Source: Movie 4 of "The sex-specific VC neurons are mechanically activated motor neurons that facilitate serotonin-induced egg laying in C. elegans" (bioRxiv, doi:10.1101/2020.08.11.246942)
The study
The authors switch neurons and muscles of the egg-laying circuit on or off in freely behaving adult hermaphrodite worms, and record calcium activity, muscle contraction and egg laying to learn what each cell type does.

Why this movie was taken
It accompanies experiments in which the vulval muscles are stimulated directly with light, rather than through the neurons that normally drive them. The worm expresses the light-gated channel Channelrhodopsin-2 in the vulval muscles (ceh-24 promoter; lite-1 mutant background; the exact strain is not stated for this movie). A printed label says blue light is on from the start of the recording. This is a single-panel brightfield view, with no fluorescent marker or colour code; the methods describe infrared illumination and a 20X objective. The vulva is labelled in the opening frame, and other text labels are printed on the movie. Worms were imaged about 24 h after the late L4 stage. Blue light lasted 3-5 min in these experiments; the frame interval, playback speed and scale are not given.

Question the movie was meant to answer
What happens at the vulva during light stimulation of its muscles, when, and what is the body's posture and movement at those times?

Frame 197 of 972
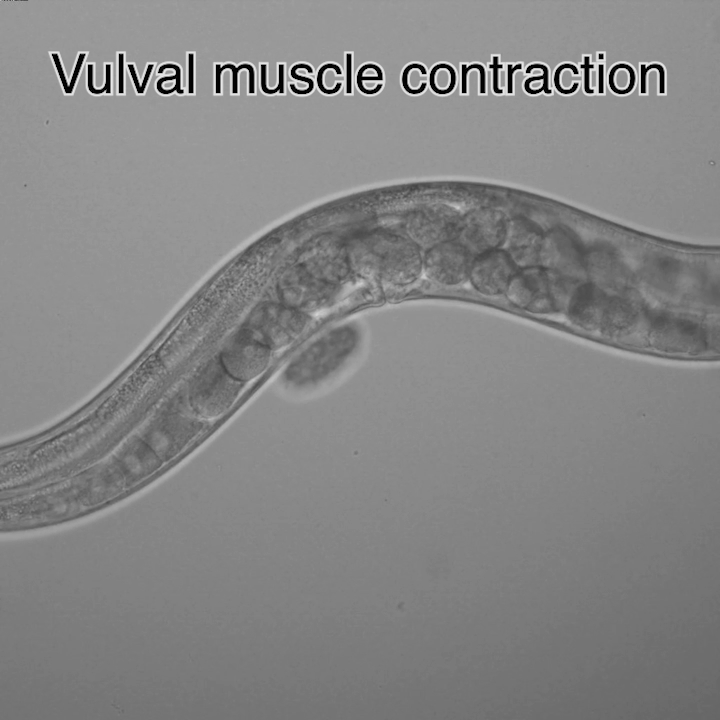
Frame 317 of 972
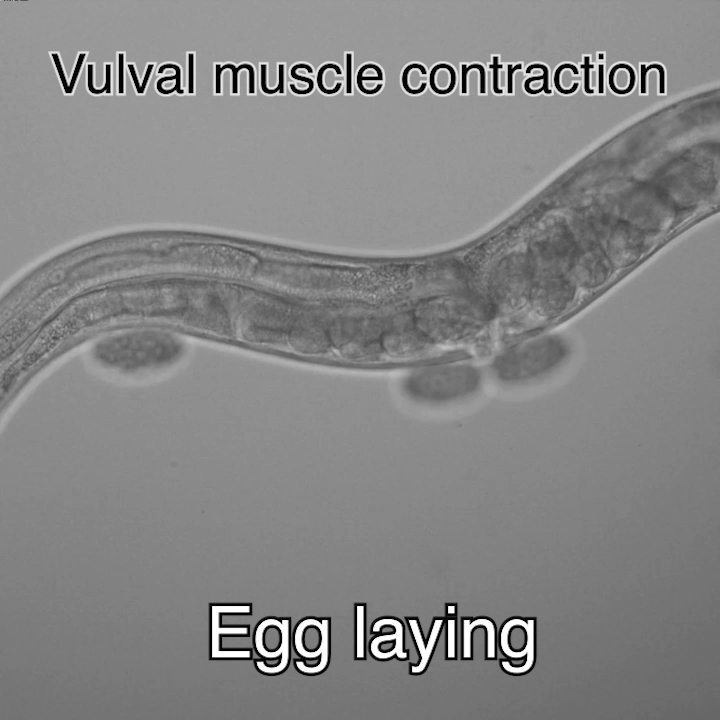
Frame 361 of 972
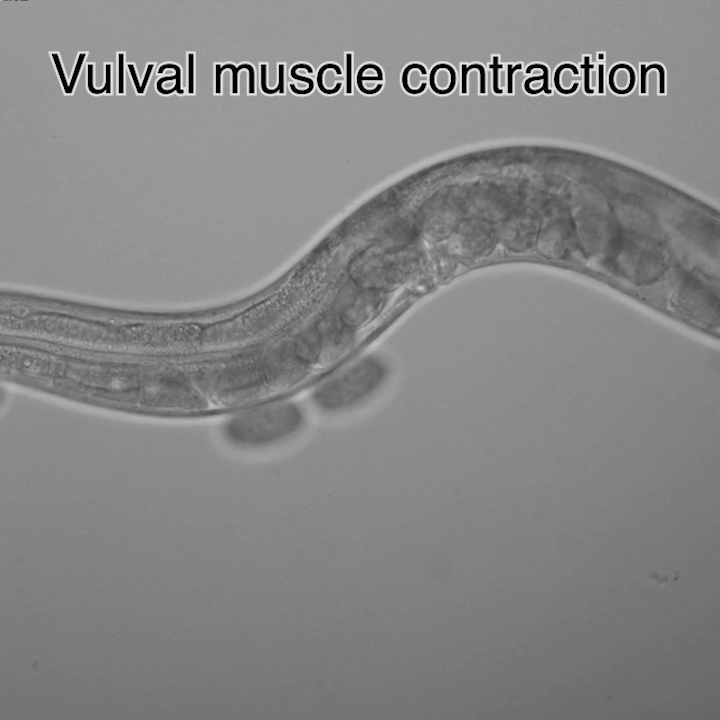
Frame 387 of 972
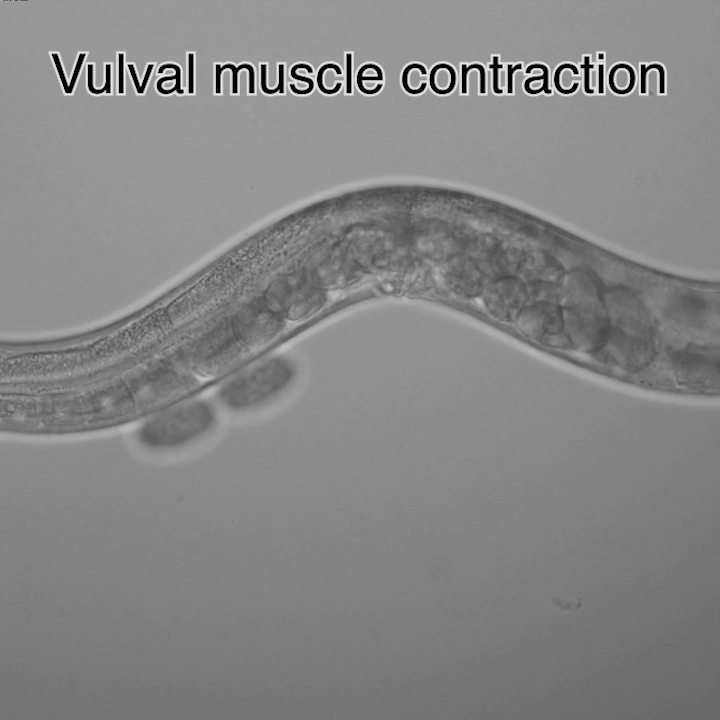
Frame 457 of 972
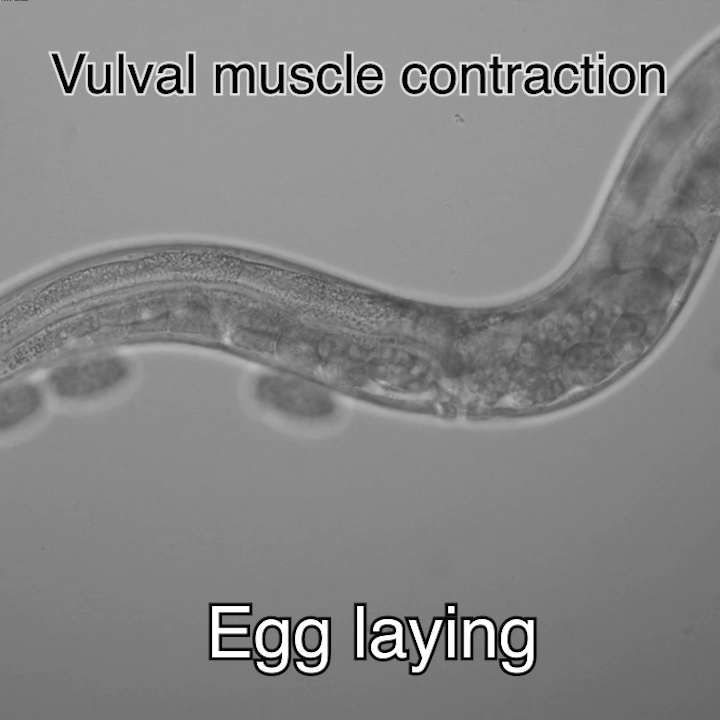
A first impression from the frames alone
Under tonic vulval muscle drive, later egg release locks to ventral lengthening, one bout per cycle, then drops out. Seen: the contraction label stays on, yet after the first egg every release falls in a half-cycle where the vulva moves from ventral concavity toward convexity: two eggs at about 311, one at about 415, one at about 583. The next two such half-cycles (about 717-787 and 879-955) give none. No egg leaves in the ventral-shortening half-cycles after frame 197. Known: in unstimulated worms, egg-laying vulval muscle calcium transients start as the ventral side begins to shorten after its most relaxed state (PMC5142809). Inference: bypassing normal muscle timing may expose a second, mechanical gate. Relaxed ventral body-wall muscle would let already tense vulval muscles open the slit, while shortened muscle would oppose them. The first egg (113), near the opposite transition, is an exception.

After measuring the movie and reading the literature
Egg release follows body bends, as authors report
With its vulval muscles driven continuously by light, one worm laid eggs in 4 release events, 3 of them (all but the first) while the belly wall at the vulva was lengthening; the source paper already reports and explains this, and the count is too small to prove a lock to the bend.

A worm whose vulval muscles are held contracted by light still crawls, and each bend alternately shortens and lengthens the belly wall at the vulva. The reader saw that after the first egg, eggs left only during lengthening, and that release then stopped.

What speaks against a lock comes first. This is one worm with four release events; three of four fall in lengthening and the first does not. Three of three later events has p = 0.29 against shifted release times, and exit phases are not significantly clustered (p = 0.34; about 0.8 with the first egg, phase assumed). Tests that would decide the mechanism, such as exit phase in many stimulated worms with muscle calcium alongside, cannot be run here.

The description itself is confirmed. Eggs first appear outside at frames 113 (one), 311 (two), 415 (one) and 583 (one). I tracked the vulva and measured bending on the back edge, which laid eggs do not distort. Of five lengthening half-cycles after frame 197, the first three each hold one release event and the last two none. With 0 as contracted and 180 as relaxed, exits fall at about 171, 57 and 41-84 degrees: a broad spread. The flank that leads the bend is clearly stretched at 415 and 583, near zero at 311, and contracted at 113.

Movie 5, with the same stimulation, agrees in a weaker way: both labelled laying windows span ventral concave to convex. Labels are not exits, and I read this by eye.

The finding belongs to the authors. Their text cites this movie for the vulva opening only when adjacent belly muscle was relaxed, and proposes that contracted body-wall muscle physically resists opening. The reader's mechanical gate is that proposal. In unstimulated worms, egg-linked muscle transients start near 225 degrees.

The cause is untested. The single calcium trace under light (Fig. 7C) carries shrinking ripples, so locomotor neurons may still pulse the muscle. As for the dropout, the vulva looks open at 745-765 with no egg over it, while an egg lies over it just before the 311 and 415 exits. That favours lack of an egg in position over failure to open, although eggs remain on both sides and the egg laid at 583 started beside the vulva.

What remains beyond the passages I read is small: one early exception to 'only opened when relaxed', two empty cycles, and the exit phases. I score it low because observation and explanation are already in the source.

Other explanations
1. Residual rhythmic calcium from locomotor (VA/VB to vm1) input. For: the one plus-ATR trace in Fig. 7C has ripples on its plateau for over a minute, shrinking later. Against: the text calls activity sustained; the ripples' bend phase is not given. About 0.35, possibly together with mechanics.
2. Chance in this movie. For: p = 0.29 by circular shift; first egg breaks the pattern. Against: Movie 5 labels agree. About 0.2.
3. Egg supply, for the dropout only. For: in the empty cycle at 745-765 the vulva looks open with no egg over it, unlike 307-309 and 411-413. Against: eggs flank the vulva on both sides, and at 579-581 the egg lies beside rather than squarely over the vulva yet leaves at 583. About 0.5.
4. Declining muscle response, for the dropout only. For: Fig. 7C declines slowly. Against: the vulva still looks open at 745-765. About 0.3.
5. Splices or labels as artefact. No jump in frame differences; exits scored from pixels. Under 0.05.

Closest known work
Nearest: the source preprint 10.1101/2020.08.11.246942 (opened): same movie, observation and mechanical explanation. Left as new: only the first-egg exception (1 event), two empty cycles, and measured exit phases.
PMC5142809, Collins 2016 (opened at passages): in unstimulated worms, egg-linked VC and vulval muscle transients start at about 225 degrees; HSN transients peak near 180. Same: release tied to a bend phase near ventral relaxation. Differs: no direct muscle stimulation; calcium-peak phases, not exit alone.
Collins & Koelle 2013: cited by both; not found in the search, not opened.
PMC11722301 and PMC12633729 (osmolarity and egg laying): search hits, not opened.

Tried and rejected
First segmentation run returned nothing, redone at half size. The first dorsal-edge rule picked the wrong side when an egg was attached; replaced. A false peak at 547 came from failed matching and was masked; the smoothed curve in a check loses the last peak, taken as 931 from a check. The a check flank lags (right slightly lagging, left at the search limit) mixed in interpolated gaps; a check, using valid frames only, replaces them. Curvature in Movie 5 was read by eye. Slit width was not measured. Seconds were not attempted: playback speed is unknown.

